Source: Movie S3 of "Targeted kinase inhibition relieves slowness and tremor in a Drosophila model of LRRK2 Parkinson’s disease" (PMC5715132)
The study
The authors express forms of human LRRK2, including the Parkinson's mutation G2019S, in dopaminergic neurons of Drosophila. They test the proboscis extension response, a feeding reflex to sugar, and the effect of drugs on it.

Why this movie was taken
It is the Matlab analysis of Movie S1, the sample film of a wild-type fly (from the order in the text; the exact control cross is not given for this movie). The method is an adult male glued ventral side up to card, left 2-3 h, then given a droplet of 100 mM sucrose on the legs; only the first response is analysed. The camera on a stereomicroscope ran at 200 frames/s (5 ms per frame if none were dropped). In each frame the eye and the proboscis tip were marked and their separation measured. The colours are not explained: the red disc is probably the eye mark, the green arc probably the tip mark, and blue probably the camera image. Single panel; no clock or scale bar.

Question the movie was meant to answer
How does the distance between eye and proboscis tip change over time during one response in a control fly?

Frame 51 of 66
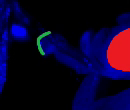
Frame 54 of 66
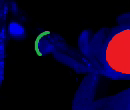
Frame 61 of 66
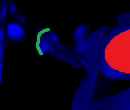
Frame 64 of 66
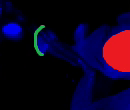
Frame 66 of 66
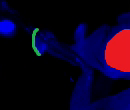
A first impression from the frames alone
Rostrum protracts further and the labellum reshapes while eye-to-tip distance stays nearly flat. Frames show: after the plateau the palp moves forward and up, and the rostrum cone between palp and eye becomes larger by frames 60-62. The labellum becomes a shorter, brighter paddle with a second bright patch across the tarsus. The tip mark hardly advances and the head stays still. Inference: rostrum drive probably continues or is renewed while the labellum tilts or begins to spread, which would shorten the far end and cancel the gain. The study's single distance would miss this late motor phase.

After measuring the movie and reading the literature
Fly snout keeps moving while its tip stalls
In one control fly, the base of the proboscis moved about 9 pixels further late in the feeding reflex while the eye-to-tip distance the study measured rose and fell back by only about 3 pixels; whether muscle or the moving leg and droplet drove this is not settled.

The proboscis of a fly is a jointed arm: the rostrum swings from the head, the haustellum from the rostrum, and the lip-like labellum tips the end. The study reduces it to the distance between eye and tip. The first reader saw the base still moving late in the control movie while that distance stood nearly still.

What must be said first is that the cause is not settled. Leg and droplet move too. A fit on frames 39-56 leaves the palp ahead of prediction at frame 62 by (-2.7, -5.6) px, but cross-validation errors are about 2 px, and larger with tarsus as predictor. A fit over all frames follows the palp to about 1 px, and the leg correlates best when it leads by about three frames. So active rostrum drive is favoured by the vertical movement and by the palp standing still when leg and droplet leave at frames 62-66, but I put it at only 60%. A held droplet, or muscle recording, is the missing test.

The movement itself is real in the one control response available. Movie S3 is the marked copy of S1. In S1 the palp, which rides on the rostrum, travels 9 px over frames 51-62 with the antenna still to 0.5 px. Part of this is recovery from a retraction at 41-46. Eye-to-tip distance goes 79.3, 82.4, 79.6 and then 84.8 at frames 51, 57, 62 and 66.

The proposed reason for the cancellation is mostly wrong. Of 7 px gained by the palp along the measuring axis, 4.2-4.9 are lost between palp and labellar notch, and about 1 beyond it. The palp-notch line turns by about 10 degrees at constant length. Swing of the outer arm fits; an independent edge angle could not be measured, and turning out of plane is not excluded. The labellum brightens and a patch appears past the tarsus, but spreading, tilt and uncovering cannot be told apart.

The one other fly, G2019S, also shows a late rostrum movement, 9.6 px over frames 127-136, but its tip distance rises by 5.5 px. Full cancellation: 0 of 1. In its earlier plateau the tip distance ranges over 71.5-83.2 px with little palp movement, yet the two still correlate at 0.66.

The paper does not report any of this; Fig. 4 plots eye-to-tip distance only and Fig. 1 shows one muscle. Independent joints and joint-angle measures during reaching for a droplet are published (PMC7316511; PMC5315463). What remains is a caution from one fly: a flat eye-to-tip trace need not mean a still proboscis. Nothing here tests the paper's slowness or tremor results.

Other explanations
1. Leg or droplet moves the proboscis, directly or with a short delay. For: palp x tracks glint at r = 0.96 and leg at 0.85 over frames 39-56; leg leads at r = 0.93; all-frame fits are good to about 1 px. In S2 the leg also sweeps past before the late thrust. Against: vertical excess at 60-63 of 3.4-6.5 px for leg+glint, and at 62-66 leg and glint move 3-8 px while the palp hardly moves. About 30%.
2. Elastic rebound from a push by the droplet. For: retraction at 41-46. Against: ends 5-6 px past the frame-39 position in x. About 10% as the full cause.
3. Out-of-plane turning of the distal parts or of the palp. Head motion is excluded; this is not. About 20% as the main cause of the apparent cancellation.
4. Hand-marking. Explains part of the tip's fall at 57-62, since the unmarked notch falls back less; cannot explain the palp.
5. Patch across the tarsus uncovered by leg movement, and labellum brighter through tilt. Not excluded, about 50%. Lamp flicker (about 7%, alternate frames) is too small.

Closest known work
Nearest, PMC7316511 (McKellar et al. 2020; opened): rostrum and haustellum joint angles, each joint able to move on its own, contact-guided reaching to a sucrose droplet through a range of angles, and separate measures of tip distance and length. Different: wild-type angles at one time point (200 ms); no late rostrum movement with a near-stationary tip in the passages I read.
PMC5315463 (Schwarz et al. 2017; opened at passages): rostrum lifting, haustellum extension, labella extension and spreading, in a stereotyped order with independent control; GMR18B07 activation lifts the rostrum and spreads the labella. Different: rostrum is the first step, timed by onset.
PMC9882754 (2023; opened at passages): lobes spread on touching food; labellum mechanosensors connect to proboscis motor neurons. Different: no such kinematics.
PMC3384023: search result only, not opened.
Left as new: only the time course in one control fly, and that it hides in the study's eye-to-tip measure.

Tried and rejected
Threshold segmentation of the labellum: erratic, replaced by edge-to-notch length. Template on the leg joint: score decays after frame 57, not used. Haustellum lower-edge angle: failed, values jump by tens of degrees and alternate with lamp flicker. My first statement that a 0.3 px fit rules out leg and droplet coupling: withdrawn, since cross-validation errors are 1.7-4.6 px across predictor sets. S2 palp at frames 123-125 unreliable under the crossing leg, score 0.80-0.88; the '18 px over 120-136' path spans that gap, so I use 127-136. Repeated frames: none, raw inter-frame differences 2.9 or more.

